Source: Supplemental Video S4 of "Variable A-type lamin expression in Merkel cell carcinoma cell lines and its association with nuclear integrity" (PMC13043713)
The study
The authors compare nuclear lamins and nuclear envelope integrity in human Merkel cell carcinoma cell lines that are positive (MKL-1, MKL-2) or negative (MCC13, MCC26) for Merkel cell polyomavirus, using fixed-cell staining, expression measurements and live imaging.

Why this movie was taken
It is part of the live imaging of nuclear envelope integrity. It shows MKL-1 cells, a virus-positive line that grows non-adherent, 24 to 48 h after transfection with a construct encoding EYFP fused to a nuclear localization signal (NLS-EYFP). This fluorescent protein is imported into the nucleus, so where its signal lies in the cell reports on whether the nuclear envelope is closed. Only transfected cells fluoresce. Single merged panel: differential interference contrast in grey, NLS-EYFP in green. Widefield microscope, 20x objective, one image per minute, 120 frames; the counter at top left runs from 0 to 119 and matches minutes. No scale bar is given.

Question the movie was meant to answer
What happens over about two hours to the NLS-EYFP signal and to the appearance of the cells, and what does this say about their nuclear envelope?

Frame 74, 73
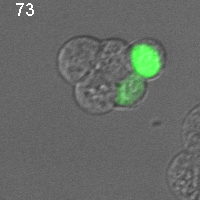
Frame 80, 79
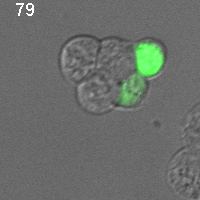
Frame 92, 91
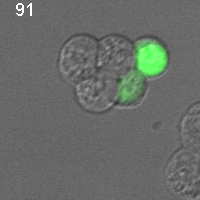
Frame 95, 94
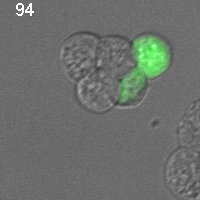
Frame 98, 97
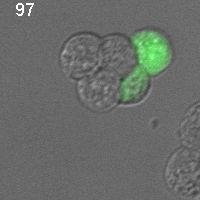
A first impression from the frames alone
A dim local fringe of NLS-EYFP exists for about 12 minutes before the main release. Frames: a dim reporter fringe appears at the corner of the flattened nuclear side around clock 78-79. It strengthens through clock 85-88 while the outward rim stays dark, and at clock 91 it runs along the top of the cell before the flood at 92-94. Knowledge: free EYFP should spread through cytoplasm in seconds, so a confined fringe is hard to explain as simple leakage. Inference: it may be a chromatin-poor nuclear bleb or herniation at a highly curved corner, which later bursts. A small leak into a cytoplasmic pocket, with cytoplasm elsewhere too thin to see, is the main alternative. If it is a bleb, the precursor to catastrophic loss would be visible well beforehand.

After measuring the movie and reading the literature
Faint glow before nuclear rupture, probably not warning
In one cell a faint green edge beside the nucleus lasts about 13 minutes before the reporter floods the cell, but the same corner showed a similar edge more than an hour earlier with no flood, and the edge appears as the nucleus slides away from its neighbour, so it is not shown to be a bulge or a warning sign.

What cannot be tested comes first. Whether reporter was already leaving the nucleus needs the unclipped EYFP channel, and about 600 of 680 nuclear pixels are clipped. Whether the fringe is a bleb needs DNA, lamin or rupture markers and z-sections, which do not exist. Everything below concerns one cell and one release.

The fringe is real. At the inner upper corner of the bright MKL-1 nucleus, green just outside the nuclear edge steps from 1-8 units (clock 30-77) to 16 at clock 78 and 43 at clock 90, then merges into the flood at 91-94. Focus and drift do not explain it.

It is not specific to impending rupture. The same corner showed a fringe at clock 3-4 and 17-20, of similar width and brightness to the later one until clock 87, with no release for over 70 minutes. So only 1 of 3 episodes preceded release. The early ones were recorded before a refocus at clock 29-30, which weakens the comparison.

Its timing follows nuclear movement. Until clock 77 the nuclear edge and outer green limit move together; from 78 the outer limit stays put while the nucleus has withdrawn, opening a gap. Brightness follows gap width (Spearman 0.97), with only a weak remaining rise over time (p = 0.07). A budding herniation should push outward, and no rounded bud is seen. I infer that cytoplasm fills the gap and passes the display cut-off where it is deep. In sister movie S3 the merged panel hides fluorescence below nearly half of full range; that S4 was scaled likewise is untested.

Evidence against this reading is substantial. Rims equally wide in DIC elsewhere on the same cell were nearly dark, both before and during the fringe: medians of 1.5-5 units against 39 at the corner. Brightness at clock 88-90 also exceeds the earlier episodes. Greater depth of the wedge could explain both, but so could a slow local leak, which I put at 20%.

S3, the only comparable movie, shows no local fringe; its glow widens in all directions one to two minutes before release, so 0 of 1 repeat.

The source text and figures I opened do not report the fringe; Figure S11, made from this movie, could not be opened. The nearest paper, PMC13761373, already reports blebs before rupture, mostly within 25 minutes. Nothing new is established here; a slow first leak remains possible.

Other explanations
Slow local leak or falling import, about 20%. For: equally wide rims elsewhere stay dark; brightness at 88-90 exceeds earlier episodes; the flood is first seen on this side. Against: earlier similar episodes without release; trend beyond gap weak (p = 0.07). The decisive test, nuclear loss in raw data, cannot be run because the nucleus is clipped.

Chromatin-poor bleb or herniation, about 9%. For: local, at a corner, minutes before release, and the rest of the rim is dark. Against: outer limit does not advance, no rounded outline, fringe merges into the flood without collapsing. DNA, lamin and rupture markers are absent, so a bleb is untested rather than excluded.

Tilt or defocus of the nuclear corner, about 6%. Focus index is flat at onset, but edge glow fell at the clock 29-30 refocus, and a single plane cannot exclude tilt.

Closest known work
PMC13761373 (opened), nearest: NLS-GFP movies of MEF and HT1080; over 80% of blebs form before rupture and over 70% of ruptures follow within 25 min of bleb formation. Same: proposed order and time scale. Differs: resolved protruding blebs, many cells, other cell types. Left as new here: nothing established; at most a possible slow first leak in one MKL-1 cell.
PMC7529418 (opened): review; nuclear protrusions often precede rupture and most ruptured cells had a bleb.
PMC12669966, PMC11883270, PMC8928808 (openings of abstracts only): DNA-poor blebs that rupture; high curvature dilutes lamin B and favours rupture.
PMC13043713 (source, opened): the release and death, not the fringe.

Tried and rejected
Refocus at onset: rejected, index flat. Drift: rejected, 1-2 px. Noise: rejected, 13 frames above the clock 30-77 level. My own first argument, that the outer rim was too thin at clock 79-90 to show reporter, holds only at 0-25 deg; at 50-99 deg some frames had rims of 5.5-8.5 px that stayed dark, so I dropped it as a general argument. Total visible green as a test of nuclear loss: it rises from 114k to 121k over 78-90 and is uninterpretable because of clipping. S3: one right-edge box rises from 95 to 122-141 at clock 23-25; fixed sectors stay at 0.84-1.20 of baseline; the skirt widens in all sectors at 23-24, so there is a brief general change but no local fringe. Some S3 sectors were already 2-3 SD wider over clock 14-24 as a whole, which includes those last frames. Rupture search in S1/S2 was confounded by other cells. Searches for slow reporter leakage before death found nothing on point.

